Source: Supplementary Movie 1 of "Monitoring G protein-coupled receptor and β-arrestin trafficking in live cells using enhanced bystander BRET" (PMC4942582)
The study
The authors build BRET sensors, in which a luciferase (RlucII, donor) on a receptor or β-arrestin passes energy to a Renilla GFP (rGFP, acceptor) anchored in a chosen compartment when the two are close, to follow protein trafficking in live cells.

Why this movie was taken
It tests whether the signal is bright enough for live microscopy. HEK293 cells express β-arrestin2-RlucII and rGFP-CAAX (anchored at the plasma membrane), with the angiotensin receptor AT1R according to the paper's matching figure. The light is luminescence from the substrate Prolume Purple, without excitation light. Left: donor filter (about 370-450 nm), light from β-arrestin2-RlucII. Right: acceptor filter (above 480 nm), mainly rGFP light from energy transfer. The panels are different dishes, so cells do not match. The stimulus is 100 nM angiotensin II; the caption says "stimulated or not", and its time of addition is not given. 60x objective, 20 s exposures every 30 s for 20 min, clock printed; no scale bar.

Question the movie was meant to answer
Do the distribution and brightness of donor and acceptor light, or the cells' shape, change over time with angiotensin II, and where?

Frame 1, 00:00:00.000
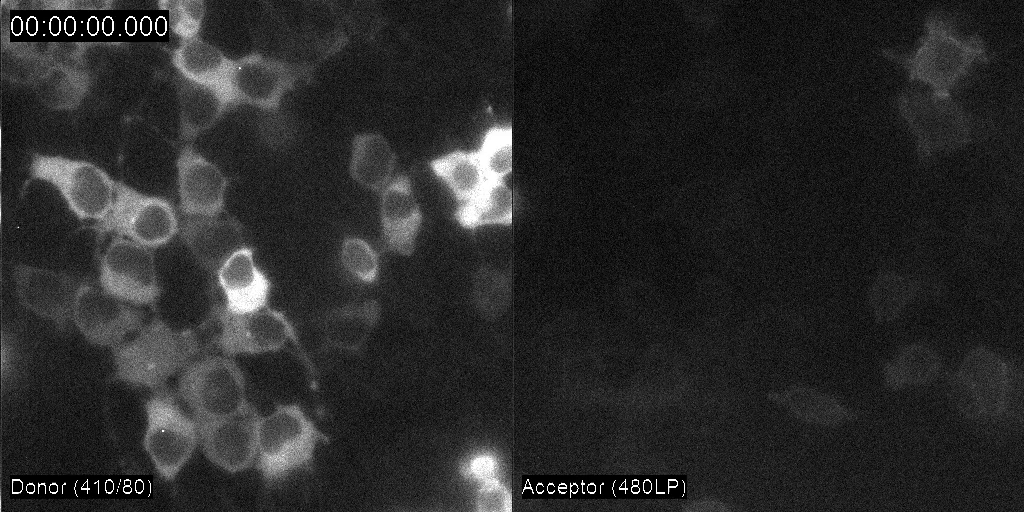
These HEK293 cells carry the two halves of a proximity sensor: β-arrestin2 fused to the luciferase RlucII, and rGFP held at the inner face of the plasma membrane by its CAAX anchor. In the paper's matching experiment they also express AT1R. From other work, angiotensin II activates this Gq-coupled receptor, GRKs phosphorylate its tail, and β-arrestin2 leaves the cytosol to bind it, blocking further G protein coupling and promoting endocytosis through clathrin. Arrival at the membrane should bring RlucII close to rGFP and raise acceptor light there; later internalization with the receptor should lower it.

For now, β-arrestin2 looks like a resting, cytosolic pool. Donor light fills the cytoplasm and thin processes but is weaker over the round nuclei, as expected because β-arrestin2 has a nuclear export signal, and most cells show no distinct rim at the membrane. Brightness differs greatly between neighbours, probably reflecting uneven sensor expression. In the separate acceptor dish only a few cells glow faintly, the uppermost with slightly sharper edges and spiky projections. This fits little energy transfer, from random encounters or a few arrestins already at the membrane, though some donor light may also pass the filter. Whether angiotensin II is already present cannot be told.

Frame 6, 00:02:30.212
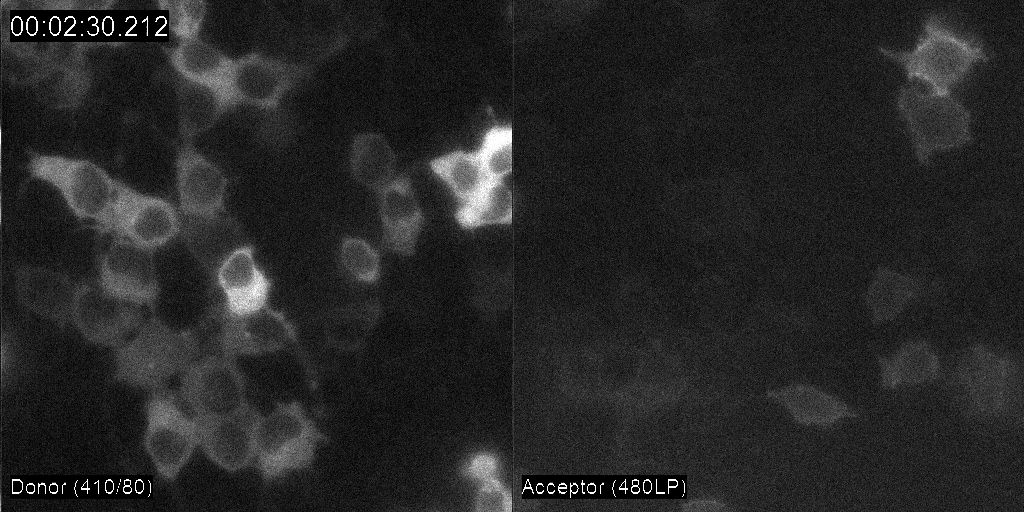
Β-arrestin2 probably begins reaching the plasma membrane in both dishes at the end of this interval. In the acceptor dish the cells stay dim or fade slightly for two minutes, then between 2:00 and 2:30 brighten abruptly, many of them two- to threefold. The upper pair shows this best, with light along their borders and the upper cell's spiky projections, where CAAX-anchored rGFP should sit. This fits angiotensin II being added around then: in other work, AT1R recruits β-arrestin within seconds to minutes. The cell-free background also rises, however, so extra substrate, stray light or a focus shift may contribute to the jump.

In the donor dish, β-arrestin2-RlucII light falls by about a quarter over the first two minutes, probably as Prolume Purple is used up, then stops falling and turns slightly upward in many cells at the same moment. The light over nuclei recovers a little more than the light in the cytoplasm, so nuclei begin to stand out less, a first hint that arrestin is reaching membrane above and below them. No distinct membrane rims have formed, and most β-arrestin2 still looks cytoplasmic. Cell outlines barely change in either dish.

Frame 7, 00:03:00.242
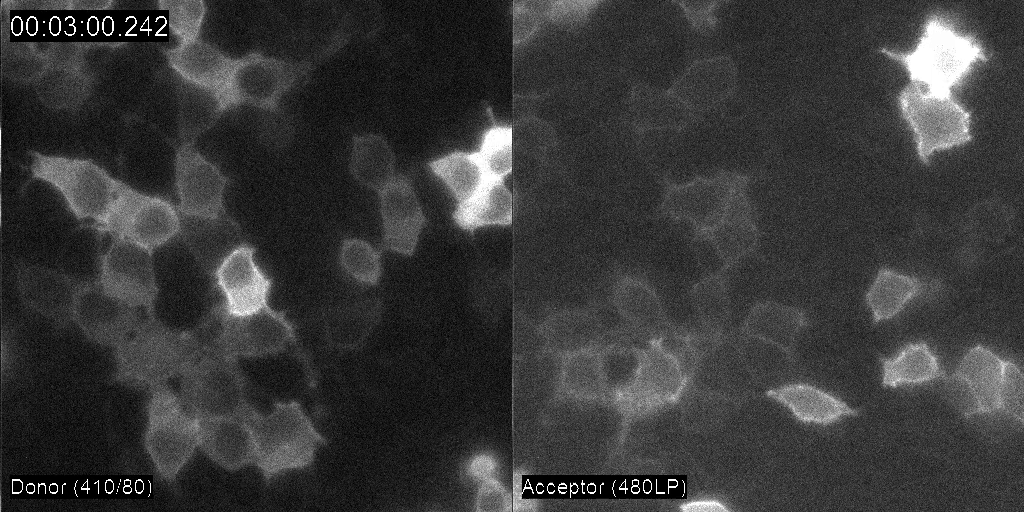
Β-arrestin2 is now being recruited strongly to the plasma membrane, most likely by angiotensin II-activated AT1R. In the acceptor dish, energy transfer to rGFP-CAAX rises three- to fourfold in most cells within 30 s: the upper cell saturates, its neighbour and the lower cells gain sharp bright borders, and many previously invisible cells appear as faint outlines. The cell-free background rises too, so added light or substrate may contribute, but it would not by itself create membrane rims.

The donor dish responds at the same time. β-arrestin2-RlucII light over the nuclei climbs by about a quarter while the cytoplasm beside them stays nearly level, so nuclei stand out less, and several cells gain crisper edges, including the bright central cell, now lit out to its corners. This fits arrestin moving from the cytosol to membrane that also lies above and below the nucleus, though a focus shift could add to it. Total donor light also rises by 10 to 20% in many cells, which relocation alone would not predict. Cell positions and overall outlines are largely kept, so redistribution explains the new pattern better than a shape change. No internal puncta are clear yet.

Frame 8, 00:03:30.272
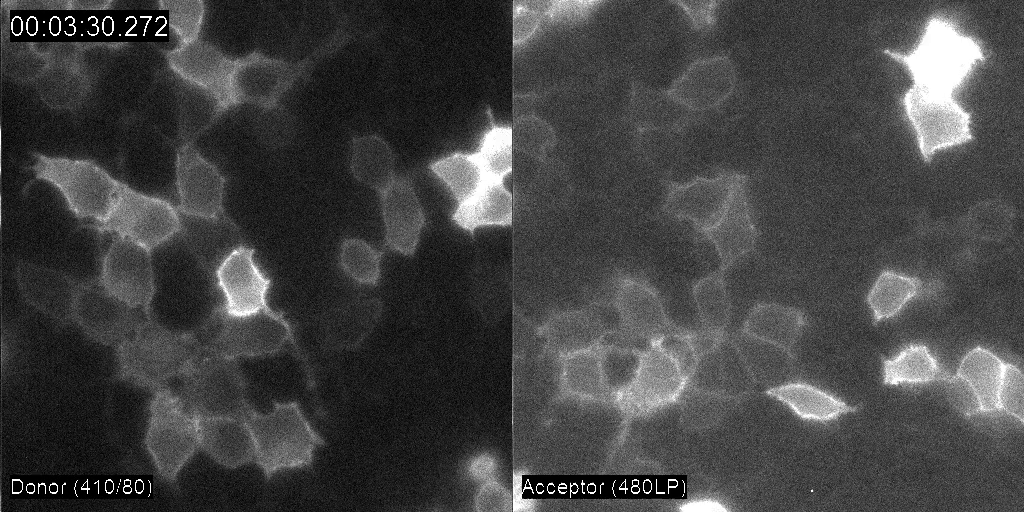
Β-arrestin2 continues to move from the cytosol to the plasma membrane, and the donor dish now shows this clearly. There, nuclei that were still outlined by brighter cytoplasm at 3:00 have almost vanished in many cells, including the upper-left pair and the bright central cell, while thin rims sharpen. Because β-arrestin2 is largely excluded from the nucleus, this probably means arrestin is spreading onto membrane that surrounds the whole cell, rather than entering nuclei. Two cells near the centre also lose a compact dot that had persisted through 2:30, one of them beside the nucleus. In other cells β-arrestin2 collects at the centrosome (PMC2579577), so part of that store may have been released, but this is a guess and focus could contribute.

Donor light per cell is now up to a third above its 2:00 level, but unevenly: a round cell at the lower right gains nothing. Fresh substrate alone should brighten every cell, so some of the rise may come with recruitment itself. A cell near the top and the middle cell of the lower trio keep a darker nucleus although their edges brighten.

In the acceptor dish, energy transfer to rGFP-CAAX still rises, but less steeply. Dim cells gain continuous borders, and the contact between the two lower-right cells is especially bright, as expected where two membranes abut. Cells keep their shape, and no clear puncta indicate internalization yet.

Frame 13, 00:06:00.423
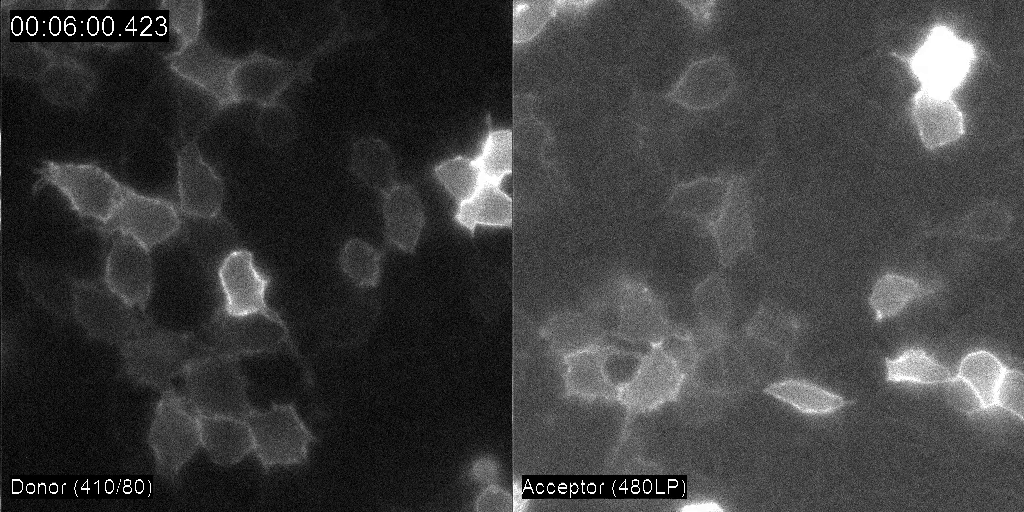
Β-arrestin2 now seems to be held at the plasma membrane, with recruitment having plateaued. In the donor dish, RlucII light fades by about 15 to 30% in most cells from 4:00, but the rims outlast the interior: the bright central cell and the lower trio keep clear borders around dimmer bodies. The cell near the top still has a dark nucleus but is now ringed by a brighter edge, so it too has recruited some arrestin.

In the acceptor dish, energy transfer peaks between 3:30 and 4:30 in most cells, and not until about 5:00 in the domed lower-right cell, then weakens, and the outlines of dim cells blur. Internalization could lower it, but donor light fades to a similar extent and no set of internal puncta forms, so substrate consumption is the simpler explanation. One small spot appears at the edge of the top cell of the left cluster by 5:30.

Cell shape now changes as well. The lower cell of the bright upper acceptor pair shortens and rounds, losing its pointed corners, while a lower-right cell stretches toward its neighbour. In the donor dish, some pointed edges pull in slightly. AT1R signalling through Gq and G12/13 can activate RhoA and actomyosin contraction, a possible cause, although ordinary motility could contribute.

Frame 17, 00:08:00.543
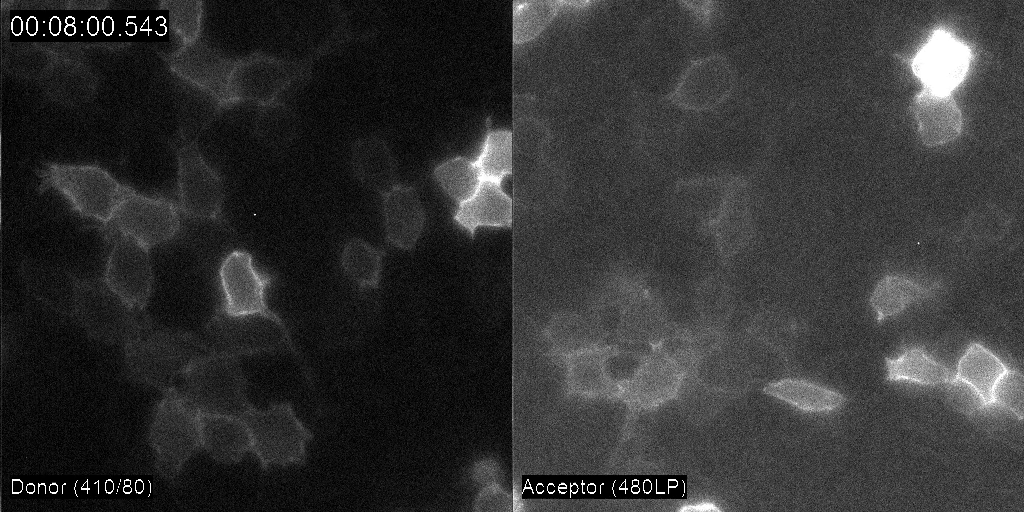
Β-arrestin2 remains largely at the plasma membrane, with little visible sign that it has followed the receptor inside. In the donor dish, RlucII light keeps fading, but rims persist around the bright central cell, the lower trio and the right-hand cluster, whose contacts stay brightest. In the acceptor dish, energy transfer falls gradually: the left cluster loses border contrast and dim cells nearly vanish, while the lower-right cells keep sharp rims. AT1R-arrestin complexes persist after endocytosis, but in other work their endosomal signal builds over an hour (PMC8027564), so little might show yet. The parallel donor fade still favours substrate depletion. The small bright spots in the left cluster stay at cell edges or junctions, unlike clear endosomes.

Cells continue remodelling. The saturated acceptor cell becomes more compact and its side spike shrinks or fades. The domed lower-right cell pushes the middle of its top outward within 30 s, between 6:30 and 7:00, by nearly a tenth of its width, and becomes a pointed diamond while its corners stay put. So fast and local an advance fits membrane lifting from the cortex under pressure, as in a bleb, better than an edge being pulled in, although an actin-driven ruffle is possible. In the donor dish the bright central cell grows a faint haze from its side corner after about 7:00. RhoA-driven cortical tension downstream of AT1R could favour both, but ordinary motility could too.

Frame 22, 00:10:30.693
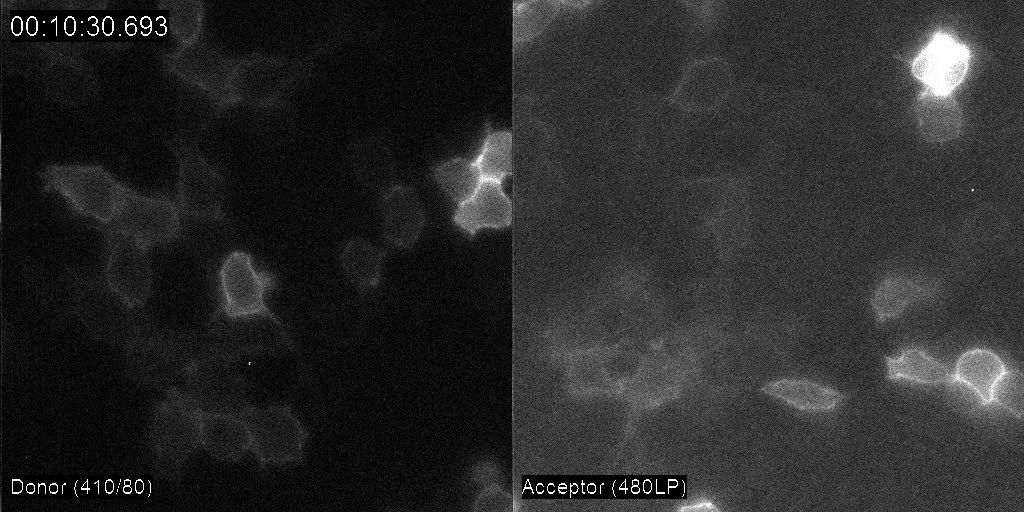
Β-arrestin2 still appears held at the plasma membrane while the light available to report it runs down. In the donor dish, RlucII light fades gradually, yet rims persist around the bright central cell and the right-hand cluster, whose contacts remain brightest. In the acceptor dish, energy transfer and cell-free background both fall, and the left cluster's borders blur. Most cells in both dishes now hold about 30 to 50% of their 4:00 to 4:30 light, so energy transfer shows no clear extra loss, and no new internal puncta appear. Substrate depletion remains the simplest explanation, but it should dim all cells alike, and the brightest cells of both dishes fade more slowly, so something cell-specific adds to it.

The saturated upper cell has dimmed enough to reveal brighter edges and lines around less bright areas, probably rGFP-CAAX membrane at folds or overlaps.

Two cells reshape. The lower-right acceptor cell gradually draws its pointed top back to a smooth dome over about three minutes, ending near 10:30, while its lower part stays narrow. A fast advance followed by slow withdrawal resembles a bleb, in which a new actin cortex forms under the membrane and contracts (PMC3989058). In the donor dish, the haze on the side of the bright central cell becomes a rounded lobe filled with RlucII light, probably a bleb that is still growing. A link to AT1R is unproven for either.

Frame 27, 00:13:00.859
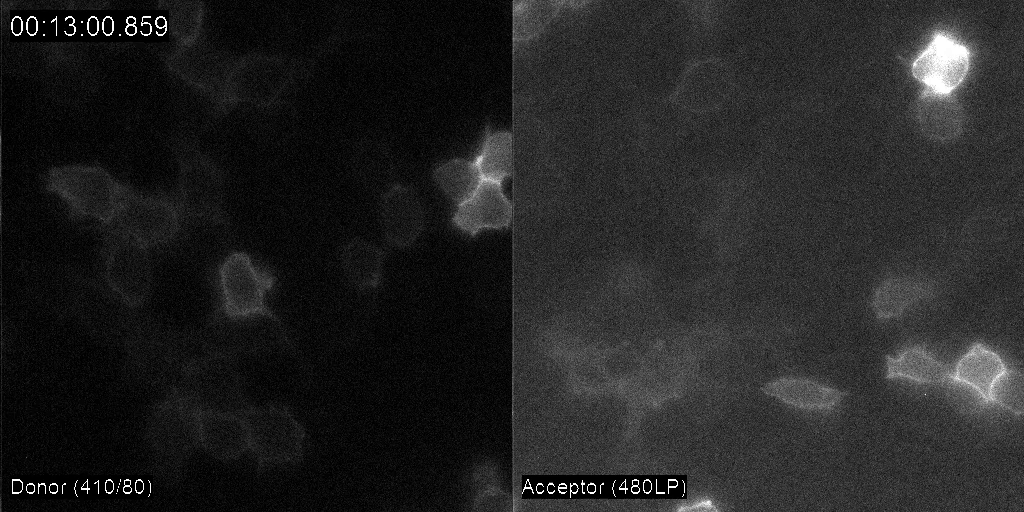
Β-arrestin2 shows no new movement: it still marks the plasma membrane while its luminescence runs down. In the donor dish, RlucII light keeps fading and the dimmest cells nearly vanish, but the bright central cell and the right-hand cluster keep their rims, with the cluster's contacts still brightest. The central cell's side lobe enlarges and, while the cell body dims, holds its light, so it is now brighter than the body centre, as expected if membrane-bound arrestin fills a small, strongly curved bulge. In the acceptor dish, energy transfer and cell-free background fall together. No internal puncta form, so substrate depletion still explains most of the loss, although weak endosomal signal could go unseen.

The lower-right acceptor cell bulges again. Its top is a smooth dome until 12:00, starts outward at 12:30 and carries a small point by 13:00, about a tenth of the cell's width beyond the dome. Its flanks and lower corners do not move in, so this is a second outward push at the same place rather than a contraction, probably where the membrane is weakly tied to its cortex. The broad diamond of 7:00 is not fully re-formed. AT1R signalling through RhoA could raise the pressure behind it, but most neighbours hold their shape, so spontaneous activity in one cell is equally possible.

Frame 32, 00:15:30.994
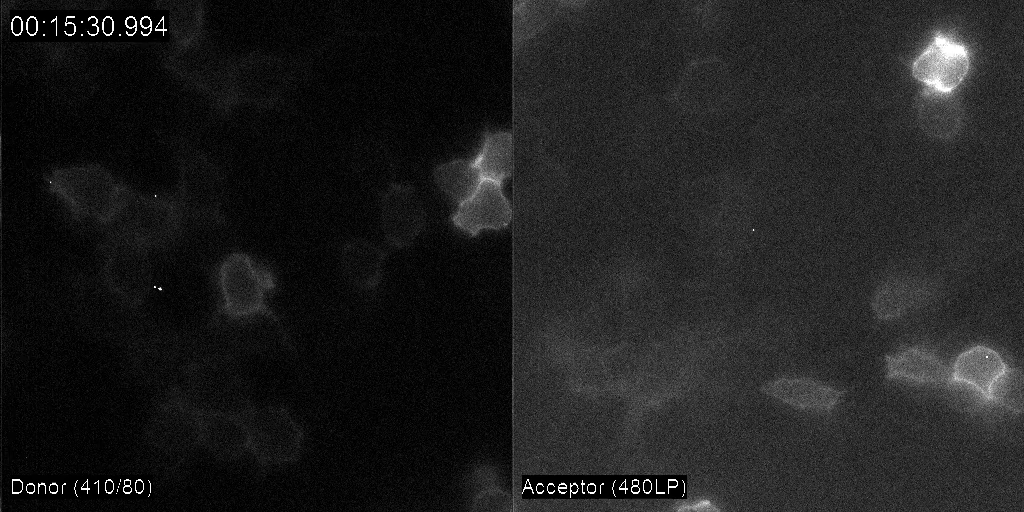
Β-arrestin2 appears to stay at the plasma membrane, with no visible second wave of recruitment or clear move inside. In the donor dish, RlucII light keeps fading, yet rims persist around the bright central cell and its side lobe and at the contacts of the right-hand cluster. In the acceptor dish, energy transfer dims along with the cell-free background, and the left cluster is now almost shapeless. The uppermost cell has lost enough light to show a distinct border around a greyer body, consistent with rGFP-CAAX at the membrane. Pinpoint specks, including one inside the lower-right cell, appear in single frames and also outside cells, so they are detector events rather than endosomes.

The lower-right acceptor cell withdraws its point slowly: it stays proud until about 14:30, is still visible at 15:00, and has merged into a high, rounded dome by 15:30, while the narrow lower corner stays put. This second slow return after a quick advance again fits a bleb being pulled back by a newly assembled cortex, though a link to AT1R remains a guess.

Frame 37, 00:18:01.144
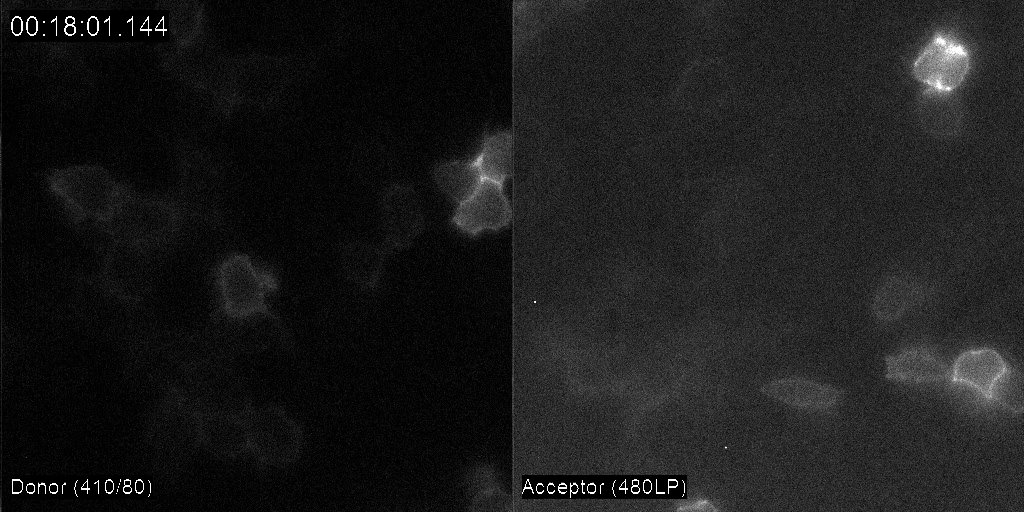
Β-arrestin2 remains at the plasma membrane with no visible change of location, about 15 minutes after the recruitment jump. In the donor dish, RlucII light fades a little further, but the central cell keeps its rim and the right-hand cluster is still brightest at its contacts. The central cell's side lobe has reached farther out and has not been withdrawn. In the acceptor dish, energy transfer and the cell-free background keep dropping together, which again fits substrate running out.

As saturation recedes, the uppermost cell shows its brightest energy transfer in patches at opposite ends, one where it meets its dim neighbour. These patches stay put at the edge, so folded or overlapping rGFP-CAAX membrane explains them better than endosomes. No puncta build up inside cells, though weak ones would now be hard to see.

The lower-right acceptor cell finishes withdrawing its bulge by about 17:00 and then holds a slightly flattened top to 18:00, with no new point. The whole return took about four minutes, against a minute or less for the advance, which suits slow cortical contraction after rapid membrane release. Other cells hold their shape.

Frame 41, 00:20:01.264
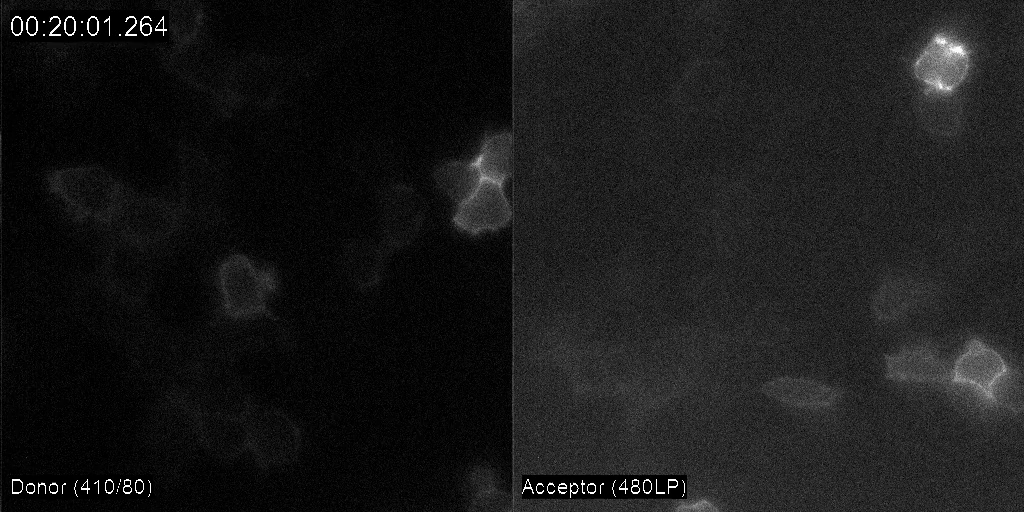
Β-arrestin2 ends the movie still at the plasma membrane, about 17 minutes after the recruitment jump. In the donor dish, the central cell keeps its rim and side lobe and the right-hand cluster its bright contacts while RlucII light fades slightly. In the acceptor dish, energy transfer and background also drift down, the uppermost cell keeps its bright edge patches, and no puncta gather inside cells. Lasting AT1R-arrestin complexes at the membrane would fit, but weak endosomal signal could be missed, because rGFP-CAAX mainly reports the plasma membrane.

The lower-right acceptor cell bulges a third time and farthest, its top jumping outward between 18:00 and 18:30, extending further by 19:00 and staying out to the end. The dimmer lobe stands beyond the dome, whose bright edge still shows beneath it, so membrane has been added outside the cell's outline rather than the edge being pulled to a point. Three advances, at about 7:00, 12:30 to 13:00 and 18:30, hint at a cycle of roughly six minutes: quick release of membrane at one weak site, then slow recovery by the cortex. This fits blebbing best, although a ruffle is possible. Other acceptor cells stay still, so a link to angiotensin II remains unproven.

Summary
These HEK293 cells report β-arrestin2 reaching the plasma membrane through energy transfer from RlucII to membrane-anchored rGFP. At 0:00 β-arrestin2 fills the cytoplasm and is weaker over nuclei in the donor dish, and in the other dish energy transfer is faint. Both dishes turn at about 2:30. By 4:00 acceptor light has risen roughly tenfold or more in most cells and outlines them. In the donor dish, light over nuclei rises to match the cytoplasm, rims sharpen, and total light climbs by up to a third in responding cells. This is probably β-arrestin2 binding angiotensin II-activated AT1R. In other work, that binding uncouples the receptor from G proteins and promotes endocytosis.

Acceptor light peaks between 3:30 and 5:00. Both dishes then dim to 20:01, mostly to a similar extent, most simply because Prolume Purple runs out, although the brightest cells dim less and keep rims and bright contacts. No clear internal puncta form, so internalization is not seen, but rGFP-CAAX would report it poorly. The uppermost acceptor pair becomes compact by 8:00, one acceptor cell bulges outward three times, and the central donor cell grows a lasting side lobe.

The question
The movie answers this partly. β-arrestin2 clearly moves from cytosol to plasma membrane in the donor dish, and acceptor light rises at cell borders in its dish (compare 2:00 with 3:30). Rims last to 20:01 in the brightest cells while overall light falls. Shape changes are real but confined to some cells (3:30 to 8:00; later, the lower-right acceptor cell and the central donor cell).

The link to angiotensin II is inferred: its addition is unmarked, and both dishes appear to respond, leaving no identified unstimulated control. The acceptor background also rises during the jump, and donor light can leak into that filter. A common substrate boost is an unlikely main cause, because donor light rises by a third at most and not at all in one round cell. Because the dishes differ, no BRET ratio can be made for any one cell, and substrate loss cannot be fully separated from late trafficking.

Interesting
1. One donor-dish cell near the top and the middle cell of the lower trio keep darker nuclei after 3:30 while others lose theirs, yet both gain brighter edges. They may have too little AT1R, more β-arrestin2 than its receptors can bind, or simply a shape that puts membrane over the nucleus out of focus. The difference is clear, its cause a guess. Labelling surface AT1R and comparing it with translocation in optical sections would test this.

2. The lower-right acceptor cell pushes the middle of its top outward at about 7:00, 13:00 and 18:30, each time within a minute or less, and withdraws the first two bulges over about four minutes while its corners stay fixed. The advances are convincing, but a six-minute rhythm rests on three events in one cell. Blebbing fits the fast-out, slow-back course best; AT1R's role is unknown. Another Gq-coupled receptor, NK1R, causes blebbing in HEK293 cells through Rho and ROCK (PMC3179504). Faster imaging with actin and myosin reporters, with and without angiotensin II, losartan or a ROCK inhibitor, would test this.

3. The central donor cell grows a side lobe from about 7:00, rounded by 10:30 and never withdrawn, and the uppermost acceptor pair rounds up between 3:30 and 8:00. Both could reflect contraction through G12/13 and RhoA, at low confidence. A membrane dye, vehicle control and G12/13-deficient cells would help.

4. Donor light itself rises by up to a third between 2:00 and 3:30, unevenly from cell to cell. Whether relocated RlucII is brighter, better focused or better supplied with substrate is unknown. A membrane-tethered RlucII control, imaged during vehicle and agonist addition, would separate these.

